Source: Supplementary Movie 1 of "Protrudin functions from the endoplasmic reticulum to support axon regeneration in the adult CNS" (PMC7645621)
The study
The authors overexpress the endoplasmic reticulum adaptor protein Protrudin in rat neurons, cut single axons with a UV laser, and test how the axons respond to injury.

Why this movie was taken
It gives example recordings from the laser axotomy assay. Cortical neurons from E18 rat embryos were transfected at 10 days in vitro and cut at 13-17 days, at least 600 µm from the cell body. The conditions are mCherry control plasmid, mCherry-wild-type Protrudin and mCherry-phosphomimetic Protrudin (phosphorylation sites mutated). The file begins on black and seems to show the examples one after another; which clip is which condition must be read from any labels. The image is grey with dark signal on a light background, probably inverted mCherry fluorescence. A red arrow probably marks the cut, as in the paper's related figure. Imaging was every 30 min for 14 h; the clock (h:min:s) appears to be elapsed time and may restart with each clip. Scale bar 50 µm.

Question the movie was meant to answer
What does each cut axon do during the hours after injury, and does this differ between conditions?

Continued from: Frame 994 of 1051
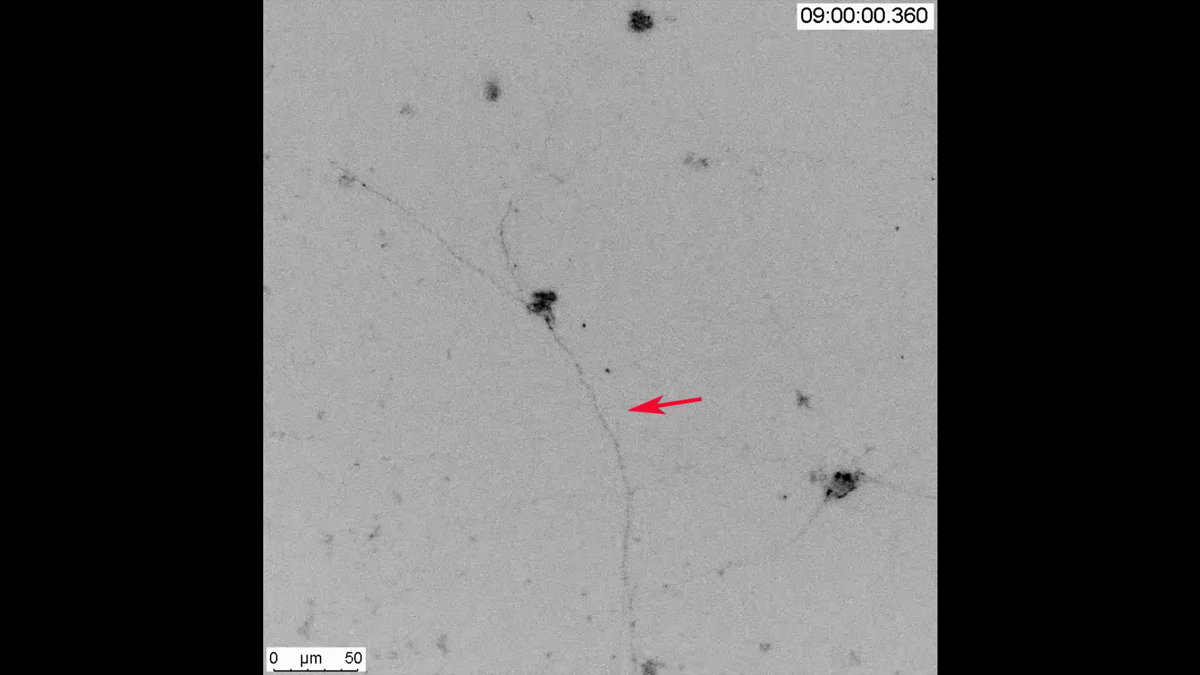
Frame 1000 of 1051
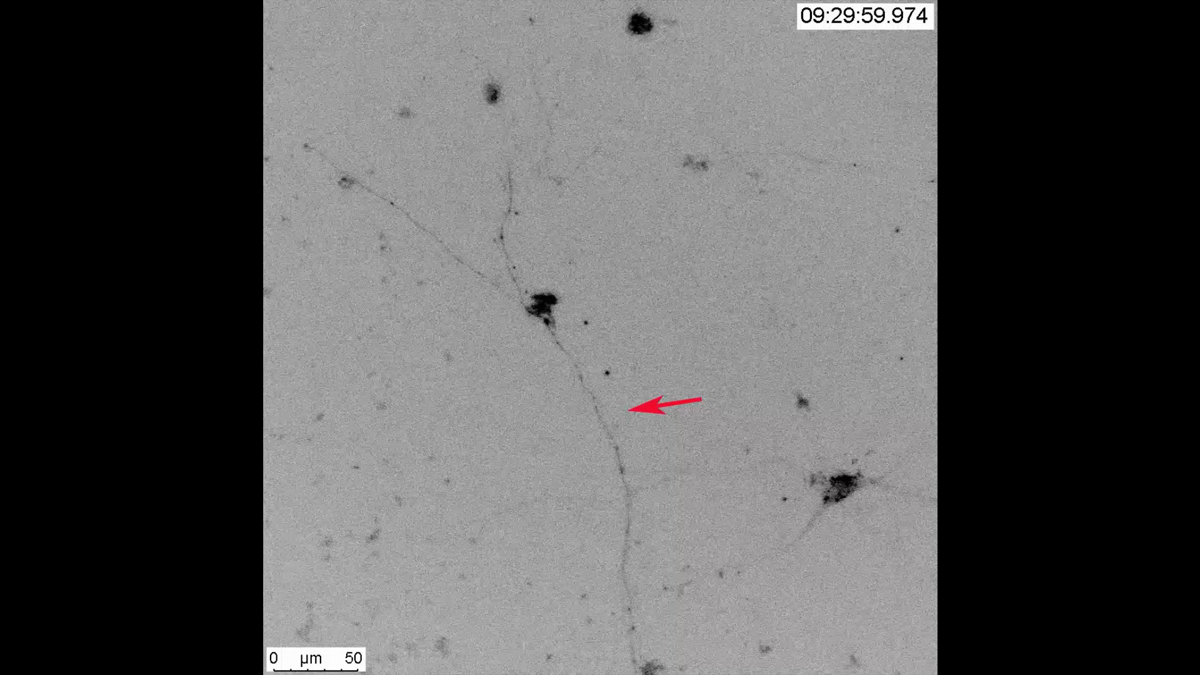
The phosphomimetic Protrudin axon is now driving growth at both of its new branches at once. Relative to fixed debris, each tip gains about 20 µm between 9 and 9.5 h, close to 40 µm/h. For the longer branch this is a little below its earlier pace. For the shorter one it is a clear speed-up, so the lag noted before was not a lasting disadvantage. The shaft is probably delivering enough membrane and tubulin to serve two tips, without one starving the other, although a single interval cannot rule out brief alternation.

The longer branch has passed beyond a small patch of debris without stopping and remains very thin, with only a small bead at its end. The shorter branch looks denser toward its tip, which may reflect ER and membrane arriving there, but neighbouring neurites also look clearer, so focus may contribute. Beads along the shaft and branches have changed position, consistent with moving cargo, though none can be tracked over 30 min. No spread growth cone is resolved.

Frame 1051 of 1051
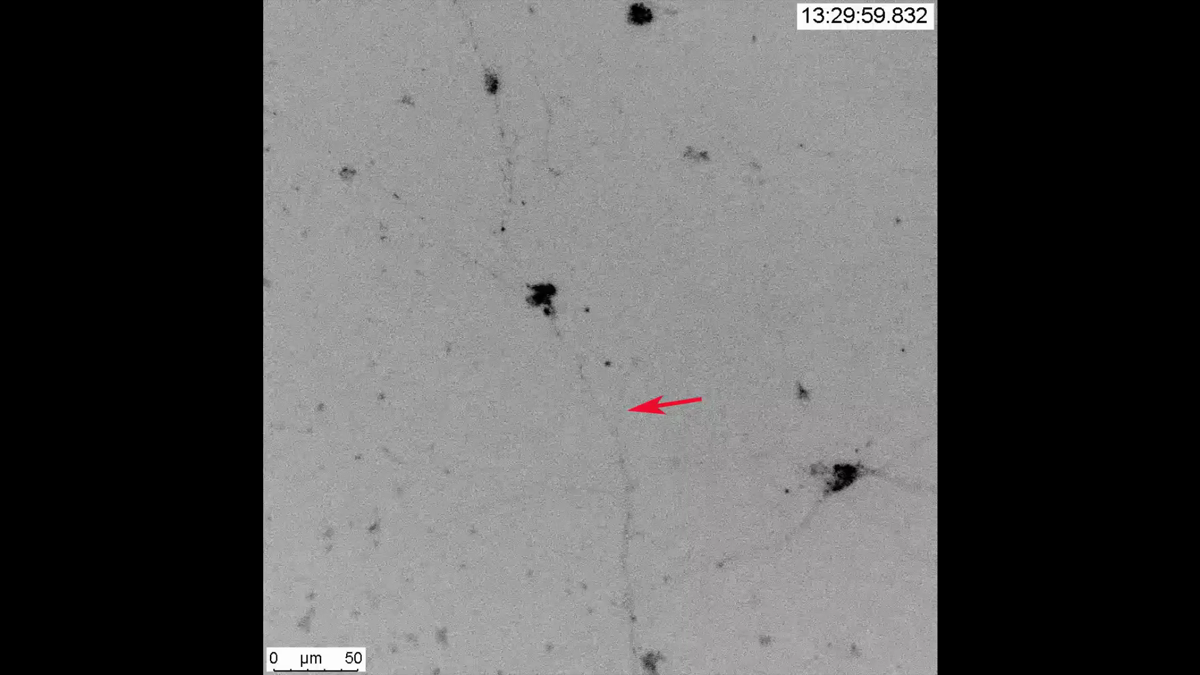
The phosphomimetic Protrudin axon keeps regenerating until at least one new branch outgrows the field, but its two branches now fare differently. The shorter branch briefly becomes the faster one: it reaches a dark body roughly 35-40 µm ahead by 10 h, emerges beyond it by about 11 h, and nears or meets the field edge by 11.5-12 h, so any later slowing would be missed. The longer branch is close to its own field edge by 10 h and reaches it by 10.5 h, then fades to interrupted traces after 12 h.

That branch has probably thinned, lost cargo or partly retracted, which weakens my suggestion that the shaft supplies both tips without competition. The parent shaft also fades near the arrow. Bleaching or focus may contribute, although a neighbouring neurite remains clear. Dilution of membrane along so much new axon is plausible, and disconnection cannot be excluded. A strand in the position of the severed distal piece is still traceable at 13.5 h. If it is that piece, it has been slow to degenerate.

Across these examples, the control stalls, the wild-type axon extends slowly and the phosphomimetic one grows farthest and branches. This fits Protrudin aiding regrowth, but single axons cannot establish the difference.

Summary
A mature cortical axon depends on somatic delivery of membrane, ER and tubulin, and a cut tests whether the proximal stump can turn that supply into new growth. The mCherry control axon already ended in a swelling when its recording opened at 2 h. This grew from about 7 to 12 µm wide as a retraction bulb, held its place, and had not regrown by 13.5 h. Its severed arbor beaded clearly from about 7-9 h and fragmented by 11-12.5 h, as in Wallerian degeneration.

The wild-type Protrudin axon paused for about 2 h, then extended behind a dense bulb, adding about 60 µm of looped path by 6 h. It slowed from about 16 to 3-5 µm/h and was roughly 80 µm from the arrow at 13 h. Its visible distal strand broke into dots by about 4.5 h.

The phosphomimetic axon had apparently died back or emptied over about 85-90 µm by clock zero. It formed a bulb by 1.5 h, about 130 µm from the cut, and sent out a thin process by 3 h that accelerated from about 13 to 35 µm/h or more. It reached a dark clump by 5.5 h and emerged by 6.5 h as two branches. The longer advanced at up to 45-50 µm/h and reached the field edge by 10.5 h. By 13.5 h the new axon was faint and interrupted.

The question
Partly answered. The mCherry control stalled as a bulb (frames 227-365), the wild-type Protrudin axon regrew slowly (547-703), and the phosphomimetic axon grew fastest and farthest and branched (889-1051). The injuries themselves are shown in frames 211, 532 and 829, and a card names the condition before each clip. The contrast is clear for these three axons, but they are examples: one axon per condition gives no regeneration rate and cannot show that Protrudin caused the difference. Expression level, injury severity and local surroundings could also differ. Growth beyond the field and late fading leave the phosphomimetic axon's final length and continuity uncertain.

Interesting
First, a terminal bulb formed in all three axons, but in the two Protrudin axons it preceded growth, and the phosphomimetic bulb vanished as the axon lengthened. A bulb may therefore be a membrane reserve rather than a sign of failure; in earlier work on such cultures regrowth also starts from bulbs (PMC5779230). The control's severed distal end gathered a bead too, so swelling alone does not show somatic delivery. The sequence is fairly clear, the reserve idea moderate. Imaging EB3, ER and Rab11 together in bulbs would test it.

Second, the phosphomimetic axon emerged as two branches from a dark clump, whose identity is unknown. Contact or adhesion there may split the growth cone, or branching may be intrinsic to the mutant. Confidence is low. Patterned adhesive spots and an actin marker could separate these.

Third, the phosphomimetic axon lost the most length early yet grew most, and its new growth left the old track. In earlier work, long retraction went with poorer regrowth, while new axons usually took a different track (PMC5779230). Phosphomimetic Protrudin might therefore act on regrowth after retraction rather than by limiting retraction. This is tentative. Imaging calcium and microtubules from the moment of injury in many axons would show whether dieback length still predicts outcome.

